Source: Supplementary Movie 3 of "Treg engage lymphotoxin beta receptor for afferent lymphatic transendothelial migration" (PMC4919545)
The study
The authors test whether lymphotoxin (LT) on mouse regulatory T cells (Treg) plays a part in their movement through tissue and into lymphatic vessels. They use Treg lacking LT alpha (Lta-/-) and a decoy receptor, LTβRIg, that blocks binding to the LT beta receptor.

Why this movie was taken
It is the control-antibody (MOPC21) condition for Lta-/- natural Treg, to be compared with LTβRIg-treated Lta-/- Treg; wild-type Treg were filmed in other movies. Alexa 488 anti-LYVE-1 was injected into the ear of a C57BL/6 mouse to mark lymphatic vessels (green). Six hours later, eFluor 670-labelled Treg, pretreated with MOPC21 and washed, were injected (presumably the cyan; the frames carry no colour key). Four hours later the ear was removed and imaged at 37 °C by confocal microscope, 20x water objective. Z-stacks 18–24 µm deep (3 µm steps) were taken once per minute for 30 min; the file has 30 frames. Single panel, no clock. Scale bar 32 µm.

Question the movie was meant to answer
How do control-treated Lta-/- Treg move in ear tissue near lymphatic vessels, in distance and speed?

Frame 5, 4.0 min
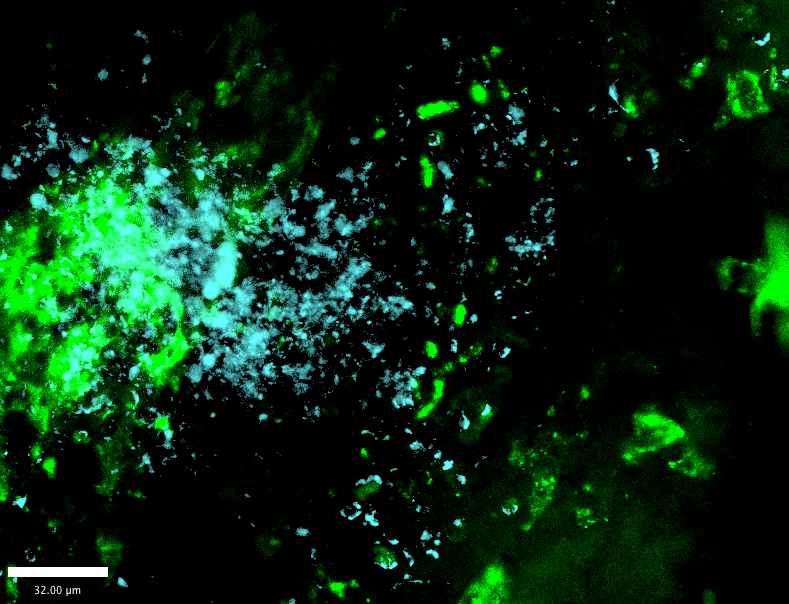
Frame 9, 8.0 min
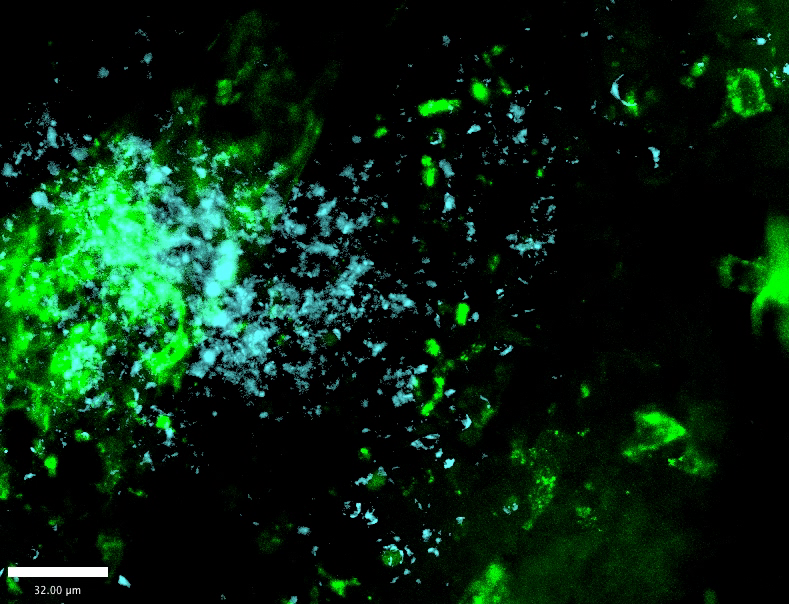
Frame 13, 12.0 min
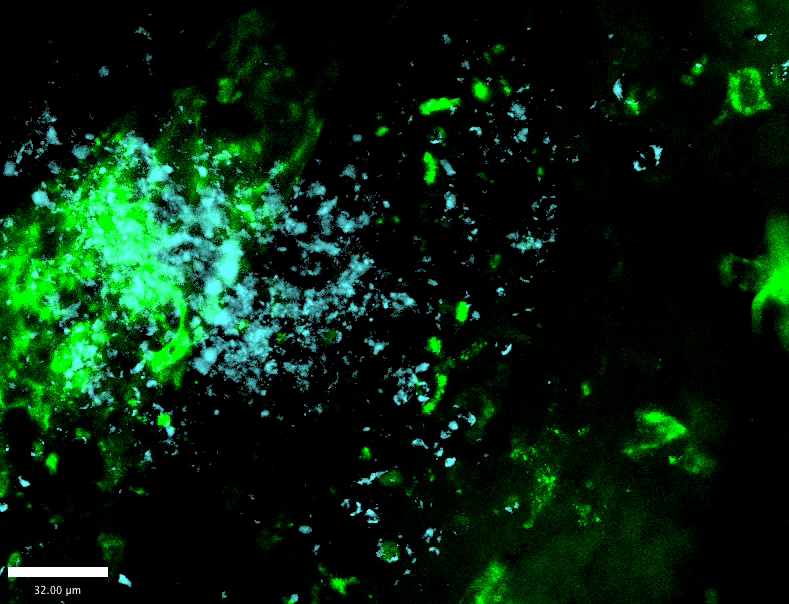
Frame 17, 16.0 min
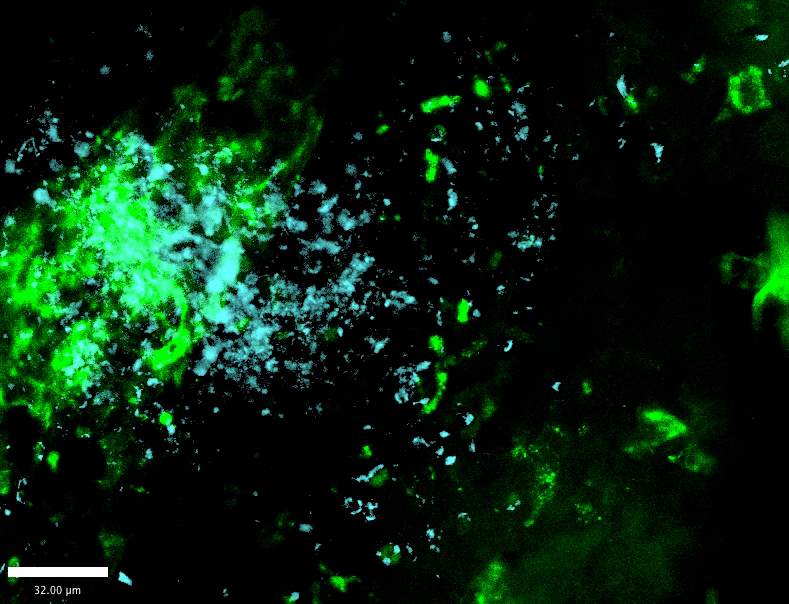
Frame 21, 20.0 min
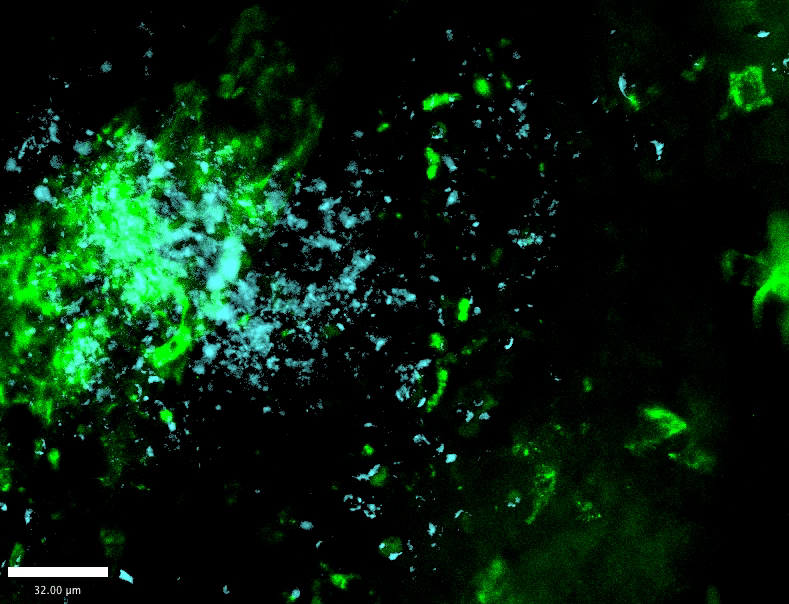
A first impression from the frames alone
Dyed patches circle the rim of a cell that stays in place, as if the whole cell were rotating. Seen in frames: eFluor 670 patches move round the rim in one sense while the 7-8 µm body does not travel. They make about one circuit between 2 and 12 min. From 16 to 29 min two patches, mostly on opposite sides, make most of another turn. Inference: rotation of a cell with dye on or just under its surface fits better than one Treg crawling over it, because the two patches keep apart. Cortical flow carrying bound membrane fragments, or phagosomes moving in the cytoplasm, also fit. Steady rotation of a leukocyte without travel is not part of the background and would mean it has contractile or flow activity without traction on the matrix.

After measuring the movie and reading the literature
Dye circles one stationary skin cell twice
In mouse ear tissue kept alive after removal, one small round cell stayed in the same spot for half an hour while dye patches on its edge went round it about twice in one direction; whether the whole cell turned is likely but not proved.

What could not be tested comes first. The file is a flat projection at one frame a minute, with no nuclear, membrane or lineage marker, so whole-cell rotation and its cause remain inferences.

What is seen concerns 1 of 5 green bodies tested, in 1 of 6 movies. Below the main dye deposit lies a round, weakly green body, 6.8 um across, with dyed patches on its rim. With field drift removed, its net shift is under 1 px in 29 min. The patches go round counter-clockwise as displayed: left in frame 3, left again by frame 13, left again at frame 30. The fitted rate is 37 degrees a minute, then 22. Two patches linked by hand in the second half move at 23 and 19 degrees a minute, about half a turn apart.

The one-way turning exceeds all 5,000 shuffles of frame order. Scored at every dye-bearing site, this body reached 3.54 and the next separate site 1.45. It is not smooth: only 19 of 29 frame pairs had a positive best shift, and profiles five or more frames apart correlate weakly.

Does the cell turn, or only the dye? Green texture away from the dye also matches best after a positive turn, p 0.007 to 0.048, while noise under the same masks does not. Against this, the long axis shows no significant turning, and the gap between patches wanders by 39 degrees. I put turning of the surface as a whole at 65%. Cortical flow over a still core is the main rival.

The body's centre also circles, at about 1 um and an apparent 2.8 min period, throughout the movie. This could be a protrusion wave, rolling in a small pocket, or partly segmentation bias, since the centre tends to lie opposite the dye. Two control bodies had weaker centroid peaks. Its direction may be aliased. A wave as the cause is a guess at 35%.

The source paper uses the film only for Treg distance and speed; Figure 3, the passages read and the supplement's text do not report this cell. The nearest paper I opened describes Dictyostelium pseudopods circulating with a 2.5 to 3.5 min period. What is left as new is one mouse tissue cell whose edge marks go round twice without travel. The literature search was shallow. A stack every 5 s with membrane, nuclear and lineage markers would decide between turning, flow and rolling.

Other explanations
1. Cortical flow carrying fragments round a core that does not turn: about 30%. For: spacing wanders by 39 deg SD; long axis does not turn. Against: weak turning of the green interior.
2. Cell crawling or rolling round a small pocket with debris attached: about 20%; it would also turn the cell. For: centroid circles at ~1 um and lies opposite the dye. Against: rolling inside a pocket needs spin opposite to the orbit, hence the aliased 231 deg/min clockwise orbit, and predicts about +65 deg/min, more than the 22-37 seen.
3. Phagosomes moving inside: about 10%. For: some dye overlies green. Against: most patches lie 8-12 px out, at the edge, and keep one sense.
4. One or two labelled Treg crawling round a fixed cell: about 10%. For: patch size resembles the fragmentary dye signal elsewhere. Against: two opposed patches at like speed, and the texture.
5. Stage drift, focus, bleaching, display threshold or chance: below 2%. Drift is smooth and shared; shuffling and the site scan exclude chance.
6. Aliasing of the patch rotation: below 5%, not formally excluded.
Rivals overlap and do not sum to one.

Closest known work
PMC2581918 (opened, passages) is the nearest: unstimulated Dictyostelium cells show a 'rotation' pattern, pseudopods propagating round the edge, period 2.5-3.5 min, short persistence of travel. Same: a circling shape or centre with apparent period 2.8 min and little travel. Differs: amoebae on a flat surface, and the passages read do not report surface marks turning. What is left as new: in 1 mouse tissue cell, marks at the edge going round about twice, in 10 then 16 min.
Not opened, search results only: PMC12582641, keratocyte cell body rotating during migration; PMC9512794, phagosomes rotating inside macrophages; PMC7028084, blebbing T lymphocytes after partial Arp2/3 loss.
Rotating blebs ('circus movements') in embryo cells are a memory lead; one search returned no such paper.

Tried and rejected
Field drift measured and removed. Chance tested by shuffling and a site scan. Masking artefact in the texture tested with noise under the same masks: noise gave p 0.71. Centroid peak at 129 deg/min survives green-only, higher-threshold and clipped-intensity centres, though the last lowers it to 0.50 of variance; neighbouring debris has at most 5% of its variance there.
Came out against my reading: long-axis rotation p 0.41; higher shape modes without a peak; weak profile correlation at 5 or more frames; centroid coupled to dye position; significant weaker centroid peaks in 2 control bodies.
Control centres misplaced in a check were corrected in a check. A check printed no numbers; only its plot is used. Searches found no paper on a leukocyte turning in place; several returned mainly physics, so absence is weak evidence.

